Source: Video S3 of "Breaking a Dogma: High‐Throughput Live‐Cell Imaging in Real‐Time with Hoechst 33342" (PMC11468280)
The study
The authors add a very low dose of Hoechst to cultured adherent cells before imaging, so that nuclei can be counted throughout a multi-day recording, and try this in several cell types and assays.

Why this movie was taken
It is an example of a drug-toxicity assay followed in real time. Primary human Tenon fibroblasts from patients (5,000 cells seeded per well, 48-well plate) are filmed without mitomycin C ("wo MMC", top) or with 15 µM MMC (bottom). All have 14 nM Hoechst (blue, nuclei) and 5 ng/ml propidium iodide (PI, red, marks dead cells). Left: fluorescence images (4× objective) with software outlines around Hoechst-stained nuclei, yellow for PI-negative and red for PI-positive. Right: matching scatter plots of Hoechst intensity (x) against PI intensity (y); the red box is the PI-positive gate, with its percentage printed. Images every 20 min for 120 h; clock in hours. Scale bar 1000 µm.

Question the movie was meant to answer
How do the number of nuclei and the share that are PI-positive behave over five days with and without MMC?

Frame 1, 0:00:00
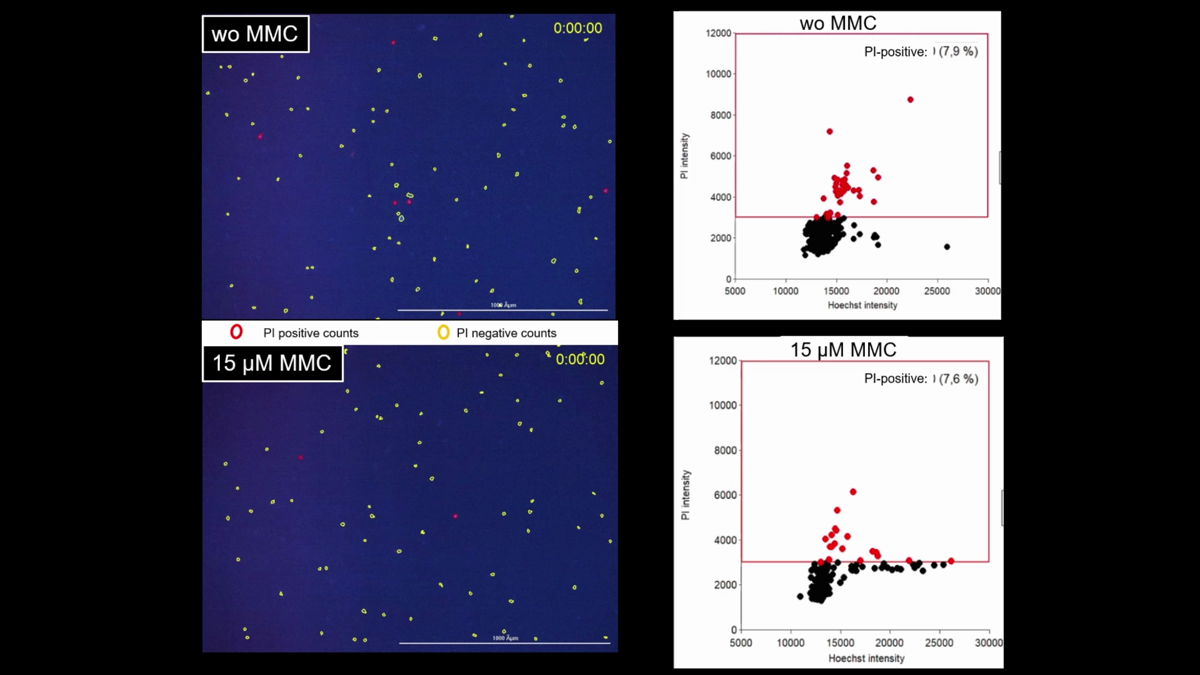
These are patient-derived Tenon fibroblasts, the connective-tissue cells whose migration, division and matrix production scar the conjunctiva after glaucoma surgery. Given space and serum, such cells spread, enter the cell cycle and fill the dish. Mitomycin C, used clinically to limit that scarring, is reduced inside cells to an alkylator that crosslinks DNA strands. Crosslinks stall replication forks, so in other cells the drug first arrests proliferation and kills later, if repair fails. The two dyes separate these outcomes: Hoechst crosses intact membranes and binds DNA, marking every nucleus, whereas PI reaches DNA only once the plasma membrane has failed. PI therefore reports late death, not arrest or early apoptosis.

At time zero both populations are sparse, with wide gaps between nuclei and ample room to grow; the treated field looks somewhat emptier, so each well is best compared with its own start. Most cells exclude PI, and the PI-positive shares nearly match (7.9% without drug, 7.6% with it). This baseline death probably reflects detachment and seeding rather than MMC. The treated well also has a tail of Hoechst-bright objects just below the PI gate, perhaps condensed nuclei, debris or uneven background; objects lying so close to the threshold make small percentage differences unreliable.

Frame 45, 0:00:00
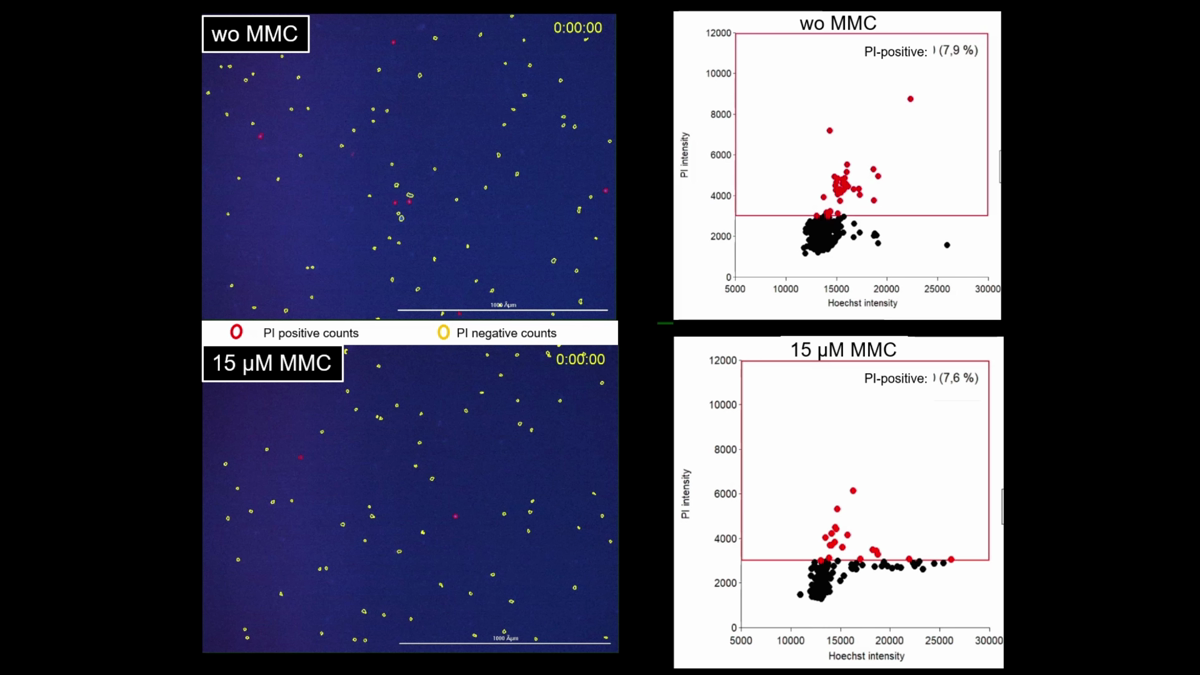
No biological time has passed: the clock still reads 0:00:00, every nucleus sits where it did, and the PI-positive shares remain 7.9% without drug and 7.6% with MMC. The movie is holding on its first time point, so this stillness says nothing about whether the fibroblasts are quiescent or whether the drug has begun to act. Both populations stay at their shared baseline of mostly membrane-intact cells, and any divergence in nuclear number or PI uptake has yet to be shown.

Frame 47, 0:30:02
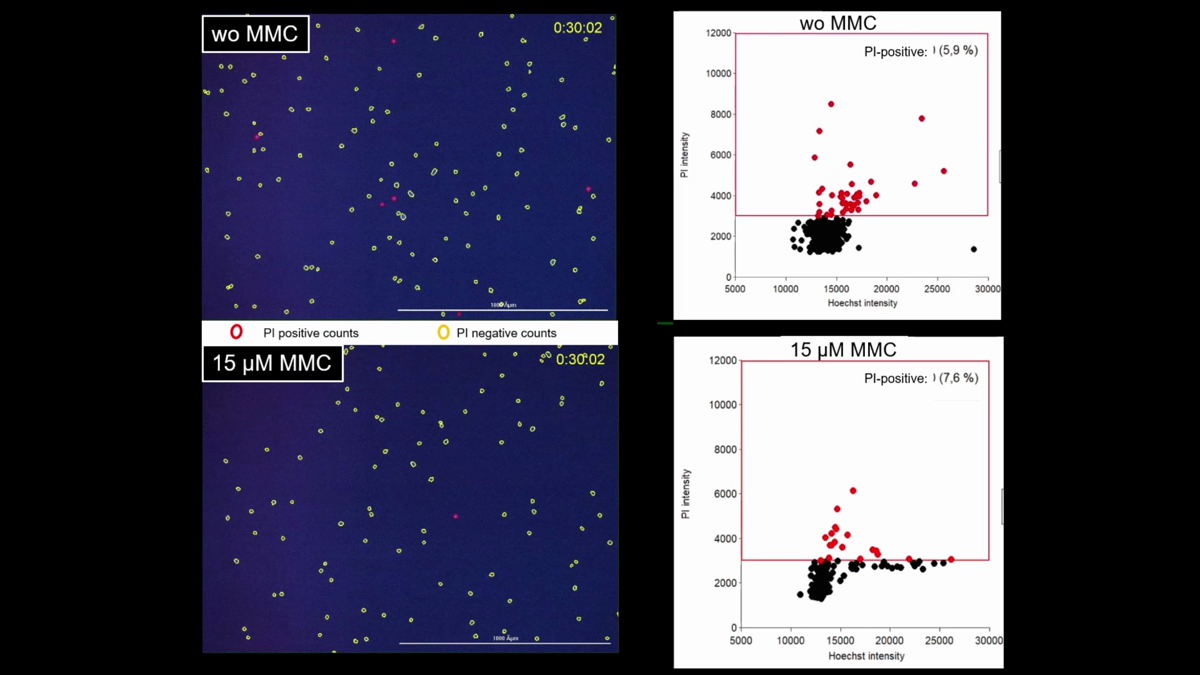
The untreated fibroblasts show no wave of death: the same six or so PI-positive nuclei persist in the field while PI-negative outlines rise by almost half, from about 66 to 97, so the share falls from 7.9% to 5.9% by dilution. Half an hour is too short for division to add this many nuclei. More likely, at 14 nM, Hoechst is still accumulating on DNA and lifting dim nuclei above the detection limit; late-settling cells could contribute. Most nuclei that were already outlined stay put, as expected of attached cells. Three PI-positive nuclei instead slide the same way by tens of micrometres, probably loosely held dead cells carried by the medium.

The treated field also gains outlines. One of its two PI-positive nuclei has not gone anywhere: a PI-negative nucleus now sits exactly where it was, so it was probably a borderline call near the gate and not a cell that died and left. The treated scatter plot and 7.6% are unchanged, apparently not updated, so they cannot be used to compare the wells here. No MMC effect is visible yet; crosslink damage typically takes many hours to become lethal.

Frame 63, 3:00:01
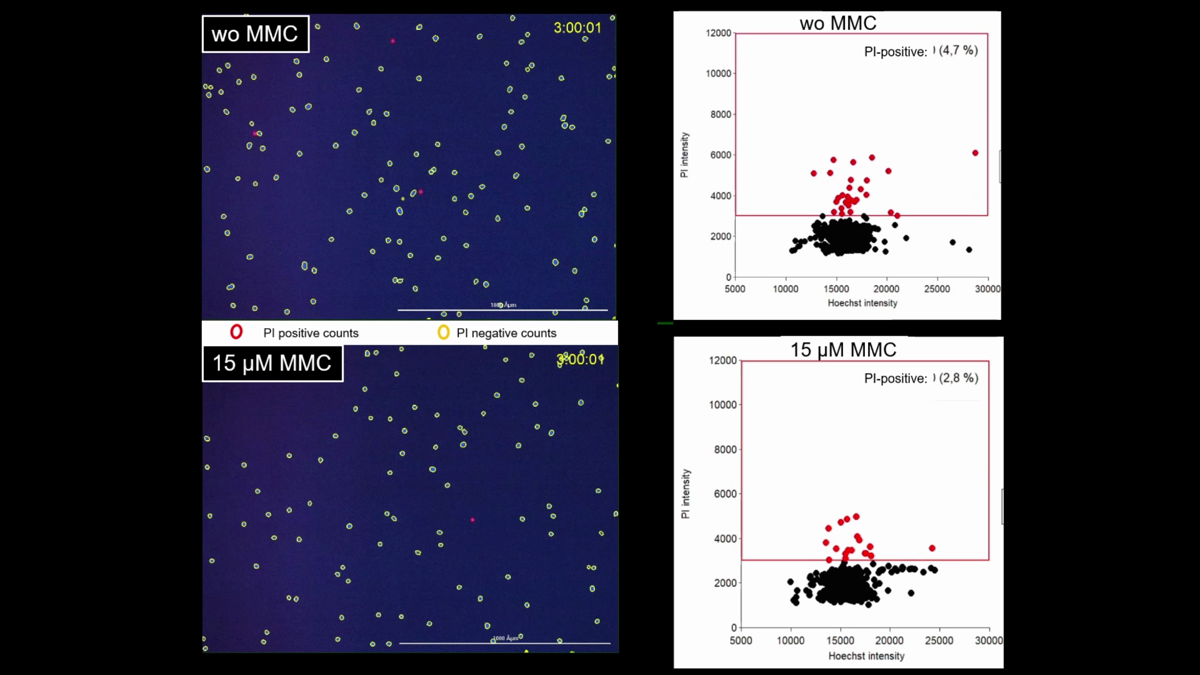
The fibroblasts in both wells are still loading with Hoechst, and neither population shows a wave of death or a burst of division. The main PI-negative cluster shifts to higher Hoechst intensity, from about 14,000 to 16,000 without drug and from 13,000 to 15,500 with MMC. This supports slow dye accumulation on DNA; a cell-cycle rise in DNA content would be unlikely to move nearly all nuclei together in 2.5 hours. The outlines also enlarge slightly, perhaps because brighter nuclei are traced more fully, or because cells flatten as they spread.

The PI-positive share falls to 4.7% without drug and 2.8% with MMC. In the treated plot about as many PI-positive points remain among far more PI-negative ones, so this is mostly dilution and not protection by MMC. Without drug, some PI-positive nuclei have also gone from the field, and one has drifted past stationary neighbours, as a loose dead cell would. The treated nuclei all shift together, a change of view.

The treated well's Hoechst-bright tail does not brighten with the cells, which favours background or debris over condensed nuclei.

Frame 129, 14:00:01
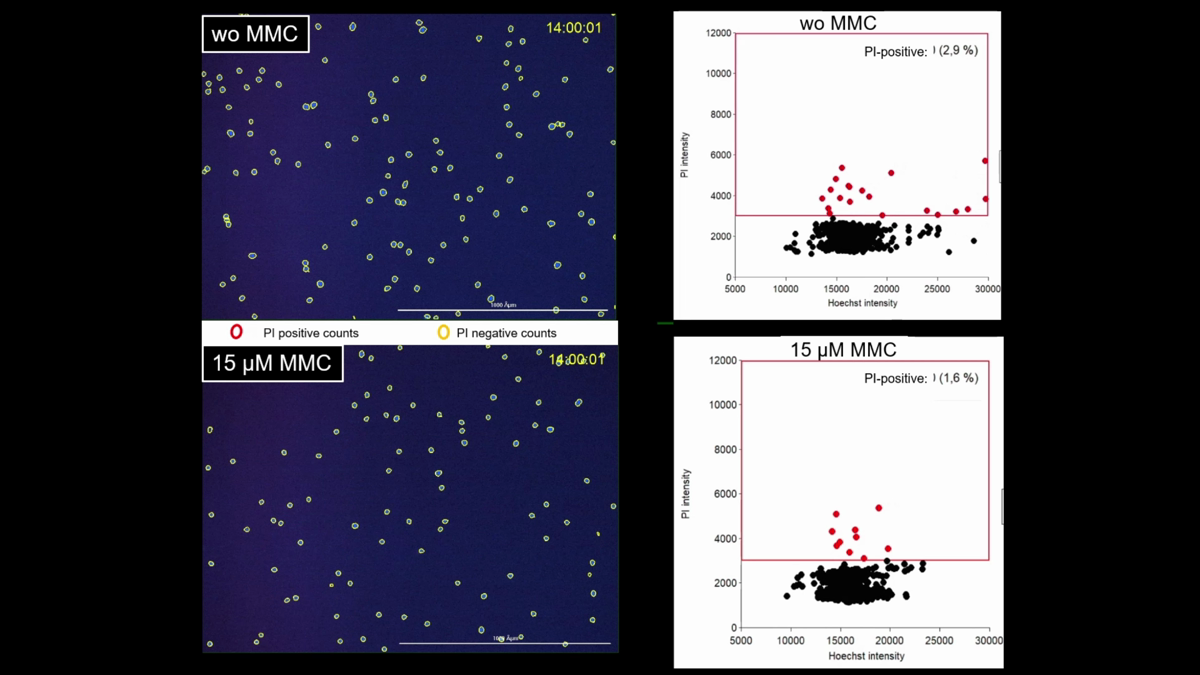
Both fibroblast populations have come through the settling phase and are now mostly intact, migrating cells. Individual nuclei have moved in different directions by tens of micrometres, which shows that cells crawl with or without MMC, although the typical net displacement over these 11 hours is smaller with the drug (about 23 against 35 µm). The PI-positive share falls to 2.9% without drug (after holding near 5% until about 5.5 h) and 1.6% with MMC. This time PI-positive points themselves become fewer, because the early dead nuclei fade: in each field, a corpse that stays put first shrinks, then drops below the PI gate as a small PI-negative object, and within one to three hours is no longer detected. Breakdown or loss of its DNA is the likely reason; washing away is not needed. Few new deaths replace them.

The main Hoechst cluster stays near 16,000, so dye uptake has probably levelled off. Without drug, a scatter of Hoechst-bright objects grows above 22,000, and some close nuclear pairs appear. These could reflect condensed mitotic chromatin and new daughters, but touching or shrunken dying nuclei would also fit, and nuclear number stays near 100 in the field.

MMC is not yet killing detectably; lesions may already be blocking replication, which PI cannot report.

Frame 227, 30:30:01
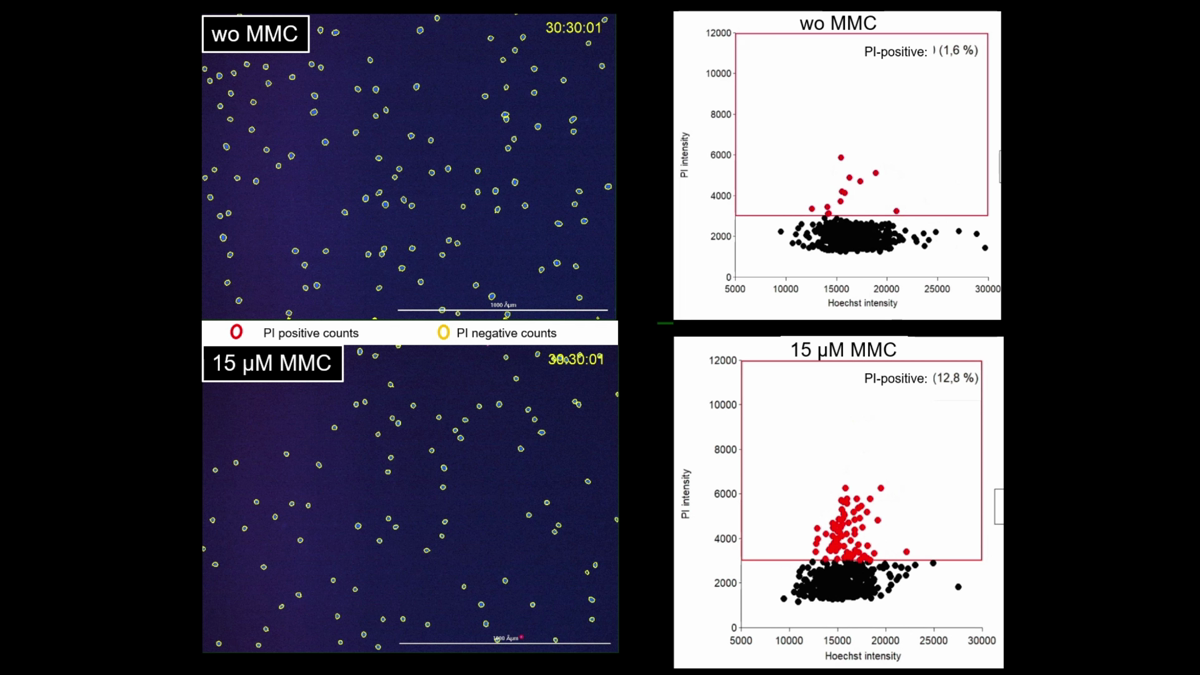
Membrane failure has begun to separate the wells. MMC-treated fibroblasts stay at about 2–3% PI-positive until about 22 h, then reach 3.9% at 24.5 h, 7.5% at 27.5 h and 12.8% now, roughly doubling every three hours. PI-positive points themselves multiply, so this is new death, while the untreated share drifts down to 1.6%.

The day-long delay argues against direct membrane poisoning and fits damage signalling first, probably crosslinks blocking replication and transcription until repair fails. The dying nuclei keep ordinary Hoechst intensity, near 15,000–16,000, so strong chromatin condensation is not evident. Their PI values run continuously up from the gate, perhaps because scarce PI loads slowly through newly leaky membranes.

Only one nucleus in the treated field is clearly PI-positive, so the plot probably samples more of the well, or death is patchy. The treated field holds steady near 80 nuclei. Untreated cells are only starting to grow: the field goes from about 100 to 105, and at about 26 h one large, Hoechst-bright nucleus splits into two close, smaller ones that move apart, as a division would. So the drug begins to kill at about the time these cells begin to divide.

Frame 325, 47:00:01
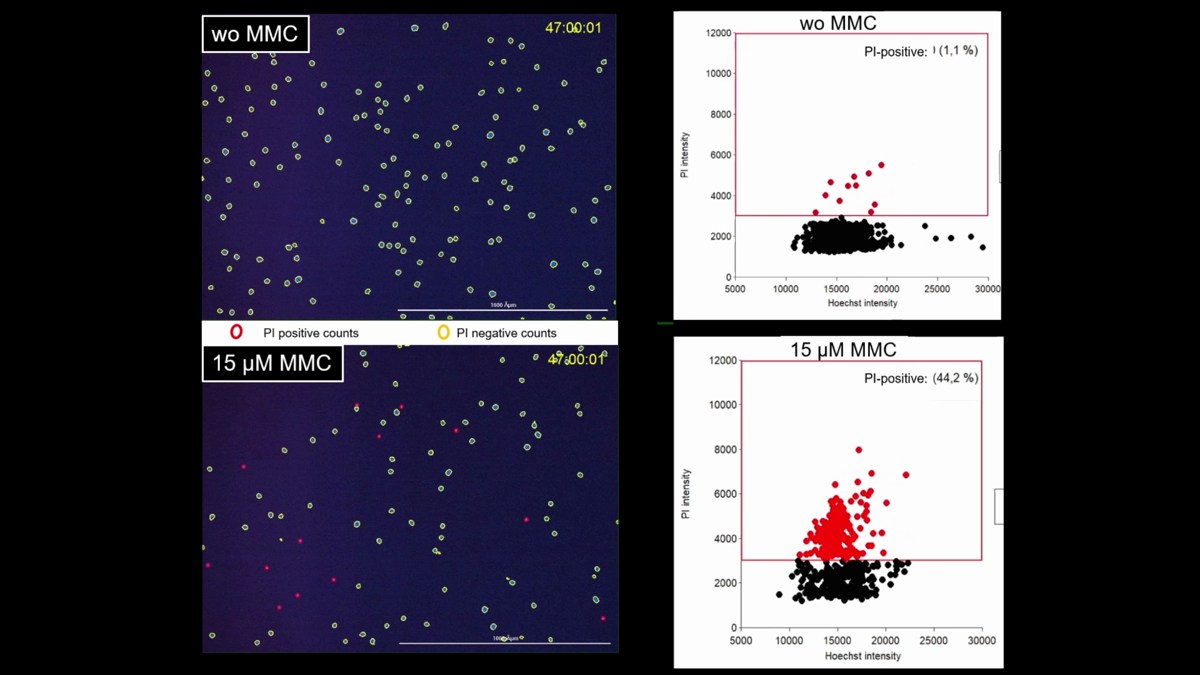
Death in the MMC-treated fibroblasts has become widespread, while the untreated cells are now dividing. PI-positive nuclei rise from 12.8% to 24.5% by 36 h and 44.2% now. The three-hour doubling has given way to roughly two percentage points per hour, unevenly, so cells are crossing a lethal threshold at different times. Differences in crosslink load, repair or cell-cycle position could explain that spread.

The displayed part of the treated well lags behind: about 13 of its 80 to 90 nuclei are PI-positive, most since 41 h, against 44% in the plot, so death probably spreads unevenly across the well. Many of these nuclei turn PI-positive exactly where an intact nucleus sat. They look smaller than intact nuclei, suggesting shrinkage. Ordinary Hoechst intensity doesn't exclude condensation, because PI can displace or quench Hoechst on DNA.

Without drug, nuclei in the field rise from about 105 to 129, mostly after 34 h. Division is visible: at least five times between 34 and 44 h, a large, Hoechst-bright nucleus, as expected with replicated DNA, is replaced by two smaller, dimmer ones that separate. I find no such split among treated nuclei, whose total stays level, consistent with MMC blocking division as well as killing.

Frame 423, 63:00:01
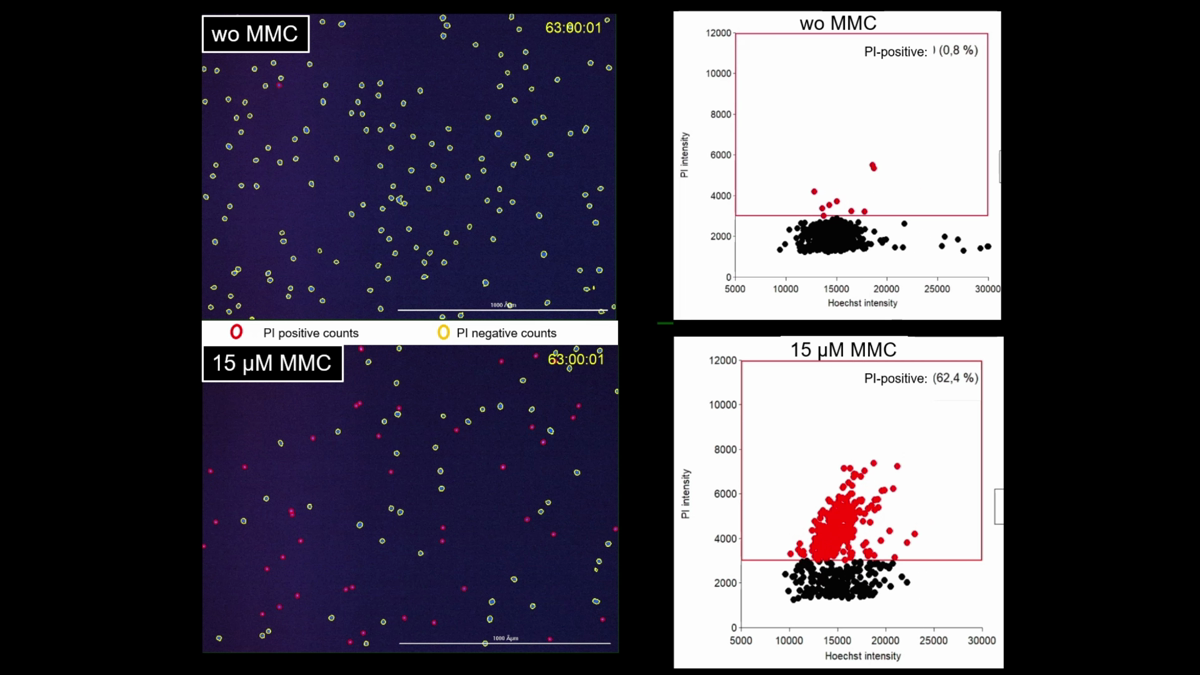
MMC-treated fibroblasts keep dying and have now passed the halfway point, at about 51 h: PI-positive nuclei climb from 44.2% to 59.3% by 57.5 h, then slow to 62.4%. Until 57.5 h, surviving cells were lost at a fairly steady 3% or so per hour, so some of the slowing simply reflects fewer cells left to die. The later dip, to about 1.4% per hour, might mean the most vulnerable cells are gone, leaving cells with less damage or better repair, but successive readings scatter by about a percentage point.

The field now holds roughly forty PI-positive nuclei, up from about a dozen. Several, including a neighbouring pair, mark spots where intact nuclei sat, and older dead nuclei have barely moved. The treated total is unchanged, so these corpses remain attached and the rising share is not produced by intact cells washing away.

Untreated cells stay viable and motile, at 0.8% PI-positive. Their expansion has slowed but not stopped: the field goes from about 129 to 136 nuclei, and at about 61 h another large, Hoechst-bright nucleus splits into two.

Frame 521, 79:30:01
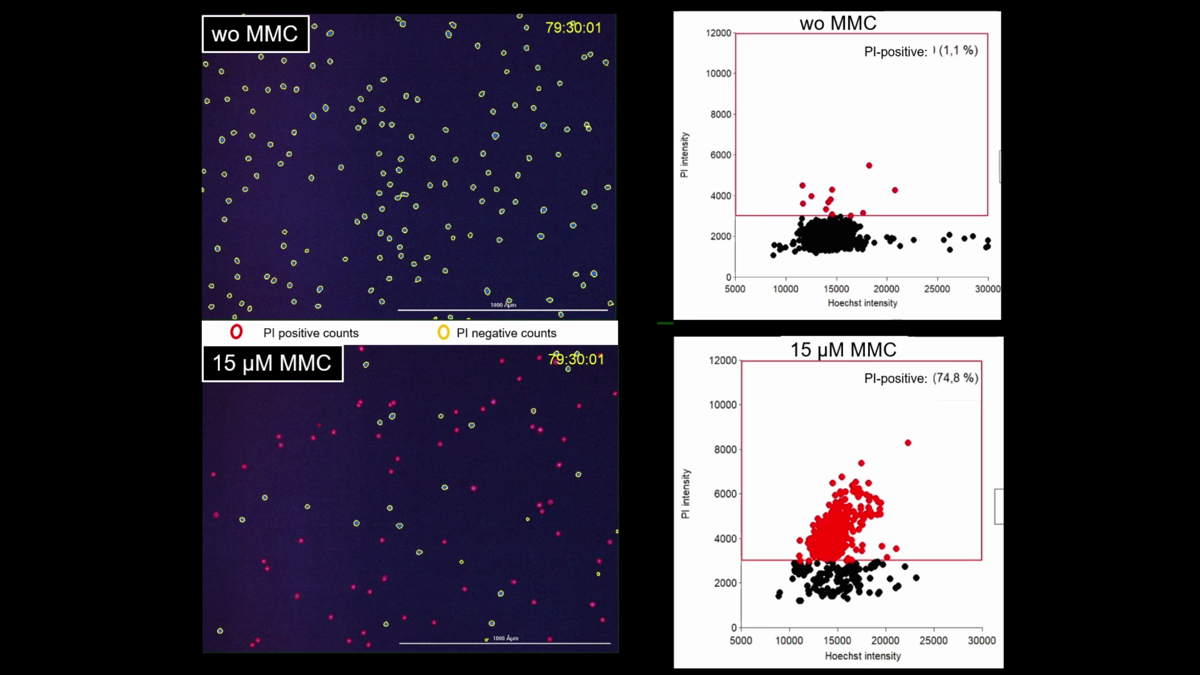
MMC-treated fibroblasts keep losing membrane integrity with no sign of recovery: the PI-positive share climbs from 62.4% to 74.8%, in steps, with a near-level stretch from 69 to 74.5 h. Averaged over this interval, surviving cells were lost at about 2.4% per hour, only modestly below the earlier 3%, so the slowdown before 63 h did not last and is weak evidence for a resistant subset. Intact nuclei in the field halve, from the mid-forties to the low twenties, as PI-positive ones rise to nearly sixty, leaving the total little changed. Cells are therefore converting from live to dead without replacement, consistent with unrepaired crosslinks killing a non-dividing population.

Not every PI-negative outline is a living cell. Of three small ones in the field, two were clearly PI-positive a few hours earlier and have since shrunk and slipped below the gate, as the early corpses did. They are probably dead nuclei losing DNA, so the gate now slightly overstates survival.

Dead nuclei accumulate while PI intensity does not climb further, so its binding may have plateaued, perhaps because the little PI available is shared among more corpses.

Untreated cells fluctuate between 0.6% and 1.1% PI-positive and remain motile, with little further expansion.

